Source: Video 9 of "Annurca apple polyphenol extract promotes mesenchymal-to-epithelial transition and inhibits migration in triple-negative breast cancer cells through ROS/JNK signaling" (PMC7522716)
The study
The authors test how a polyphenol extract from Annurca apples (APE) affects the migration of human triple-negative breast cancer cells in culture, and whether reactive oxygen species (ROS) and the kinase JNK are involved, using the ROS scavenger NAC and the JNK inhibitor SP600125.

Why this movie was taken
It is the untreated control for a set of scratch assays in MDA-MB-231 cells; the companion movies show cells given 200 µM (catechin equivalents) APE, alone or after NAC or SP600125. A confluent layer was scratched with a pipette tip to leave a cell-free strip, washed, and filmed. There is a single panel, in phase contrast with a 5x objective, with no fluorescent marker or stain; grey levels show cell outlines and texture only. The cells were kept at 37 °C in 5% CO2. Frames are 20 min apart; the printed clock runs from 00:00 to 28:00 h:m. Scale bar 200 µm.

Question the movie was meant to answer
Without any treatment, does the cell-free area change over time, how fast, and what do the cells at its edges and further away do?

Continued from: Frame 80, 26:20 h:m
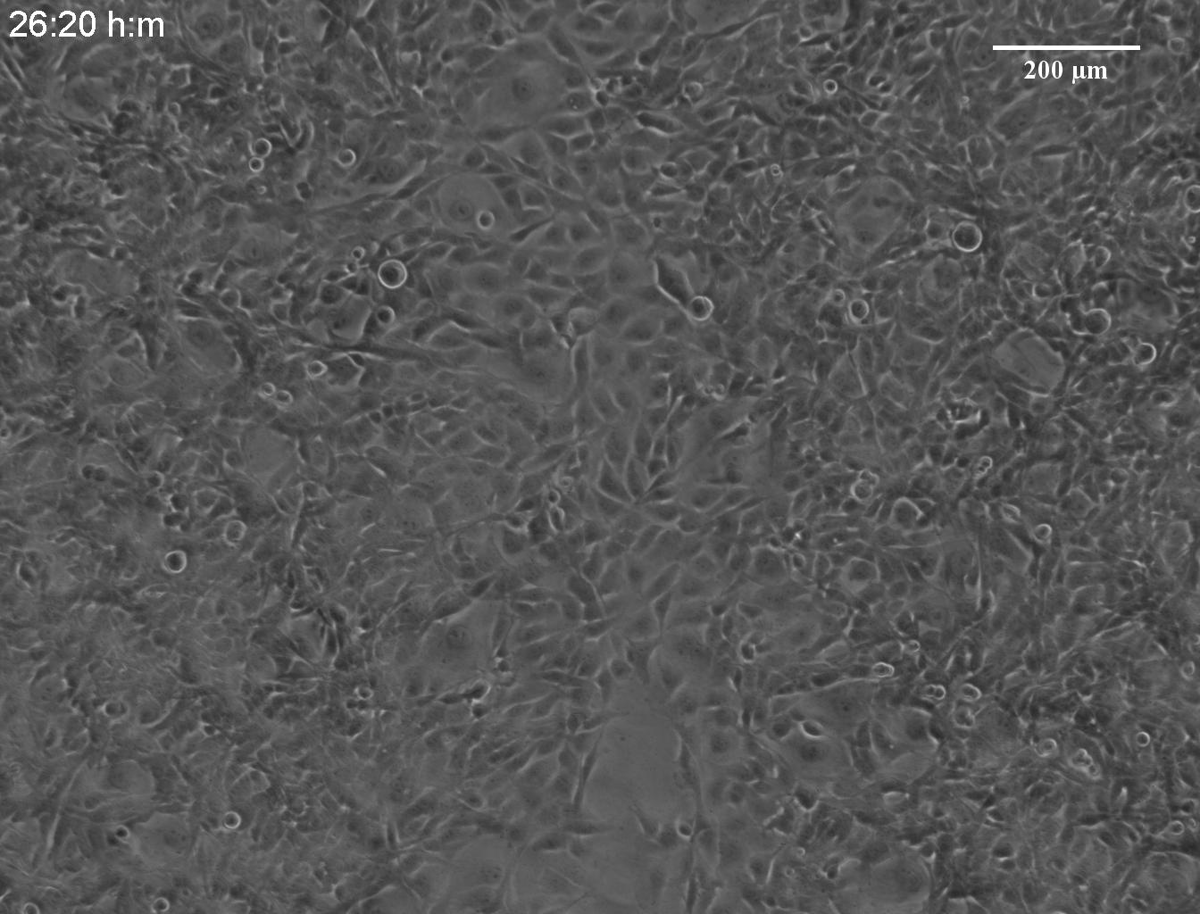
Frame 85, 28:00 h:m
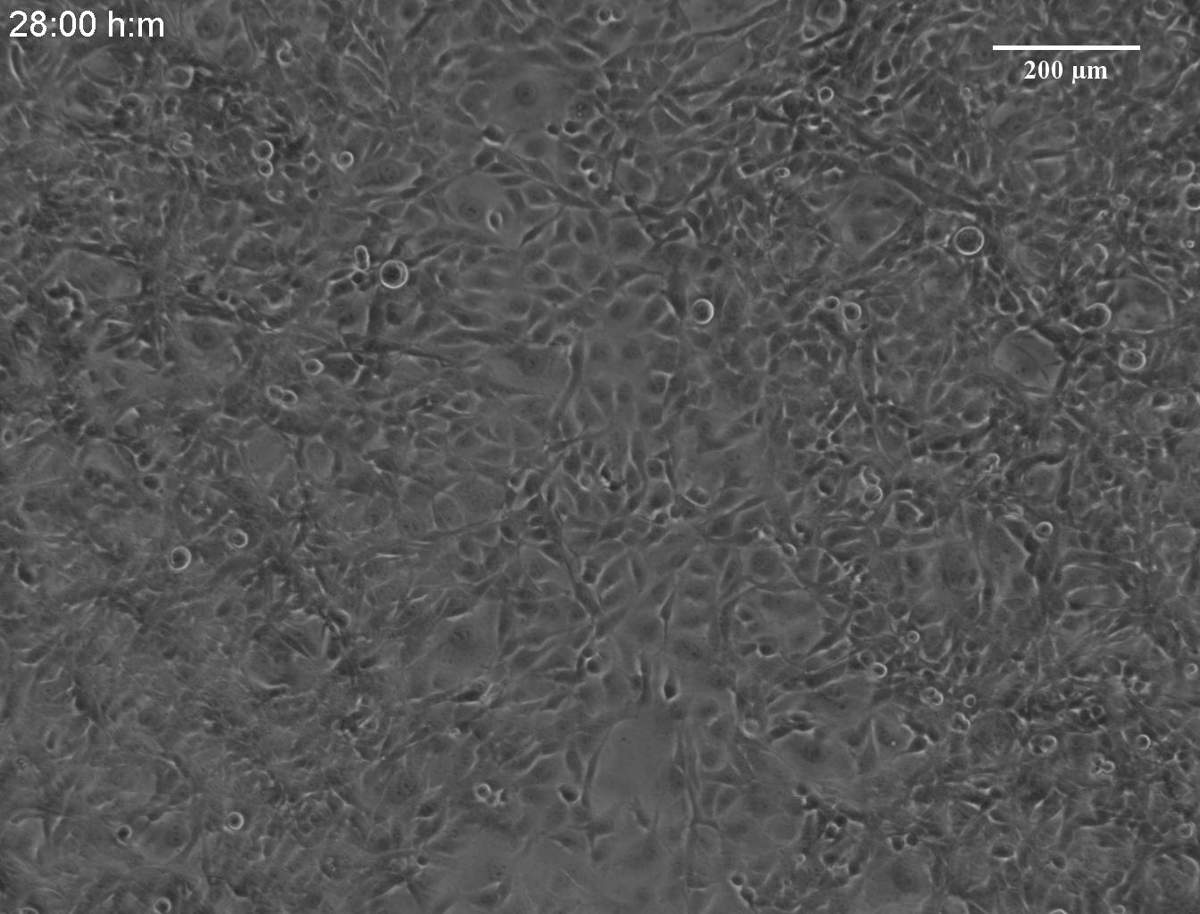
The cells end the movie with the wound almost, but not fully, closed. Thin, spread cells now occupy the open stretch below the opposing processes, so what remains is a single enclosed pocket roughly 70–105 µm wide and about 120 µm long, clearly smaller than 100 min earlier. Its upper tip also gains compact, tapered cells. The cells along its sides still lie mostly parallel to the edge, so it fills mainly from its two ends, consistent with weak inward protrusion at the sides. Within the seam, several spindle-shaped cells become compact or rounded; division is possible, but no clear cytokinesis can be followed.

The wedge-shaped cell beside the seam sphere keeps contracting, looks lobed by 27:20 and is gone by 28:00, so detachment or death is likely. The blebbed cell deep in the right layer becomes scattered fragments, strengthening death. The four persistent spheres remain uncleaved.

Without treatment, these cells bridged most of a 500–620 µm gap within about 25 h, at a steady 11–13 µm/h per side until the fronts met, mainly by crawling with division contributing. The movie sets that baseline, but does not itself test ROS or JNK.

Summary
MDA-MB-231 cells close the wound by losing contact on one side, protruding onto bare substrate and crawling, probably through Rac/Arp2/3-driven lamellipodia and new integrin adhesions, which this movie does not show. Compact marginal cells faced a 500–620 µm gap at 00:00. By 02:20 they were spreading and crawling, and by 05:00 the gap was about 390–485 µm. The fronts advanced about equally as loose, irregular streams with followers close behind, while a few leaders appeared to break away from about 11:20. Division contributed too: leaders on the two fronts divided around 06:20, 12:00, 13:40 and repeatedly between 17:00 and 19:00, and the isolated spindle cell inside the wound divided around 15:00, but crawling probably did most of the work. By 15:40 the upper and middle gap was about 100–165 µm, and opposing leaders touched or nearly touched by 20:00. The layers joined along about the upper three-quarters by 25:20, where cells became broader. From then to 28:00 the remaining gap filled from its ends, leaving one pocket about 70–105 µm wide and 120 µm long.

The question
Untreated cells do shrink the cell-free area, and the movie answers this clearly for one field. Each front averages a steady 11–13 µm/h until contact. At 20:00 the fronts start to meet; at 28:00 closure is nearly but not fully complete. Edge cells protrude, elongate, advance, round up, divide and respread. Cells farther away also elongate, rearrange, divide and sometimes die.

The answer is partial on mechanism: without blocking division, its share cannot be measured. Thin lamellae may also escape phase contrast, and ROS, JNK and APE effects require the companion movies. Supplementary Video 1 appears to show this same field, so it is not a second control. The companion with APE alone starts from a much wider gap (about 960 µm); its fronts move at a similar 13 µm/h per side until 15:40 and at about half that later, so speeds, not percentages closed, should be compared.

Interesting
Four unusually large spheres, present from about 07:20, 11:00, 14:00 and 17:40, remain uncleaved to the end, while ordinary rounded cells become pairs within an hour or so. At least three arise where a flat cell suddenly contracts. Polyploid cells may be arrested in mitosis or dying; loosely attached dead cells are also possible. Persistence is well supported, cause uncertain. Histone-reporter imaging with a viability dye, and phospho-histone H3 staining, would distinguish these.

The isolated spindle cell attaches by 03:20 and crawls at up to about 20 µm/h, faster than the fronts, but reverses every few hours along the wound and gains almost nothing before dividing. Neighbour contact or crowding may provide direction rather than motility itself. This is suggestive only, from one cell. Tracking many isolated and marginal cells at different densities would test it.

At the lower gap the sides slow from about 10–12 µm/h each (15:40–20:00) to about 2–7 µm/h by 25:20, as leaders lie parallel to the edge, while the gap shortens from its ends like a zipper. Tension along the edge or weak inward protrusion could explain it. The slowing of the sides is fairly sure, though hidden lamellae could exaggerate it. Live actin imaging, laser-cutting the edge and myosin inhibition would test this.

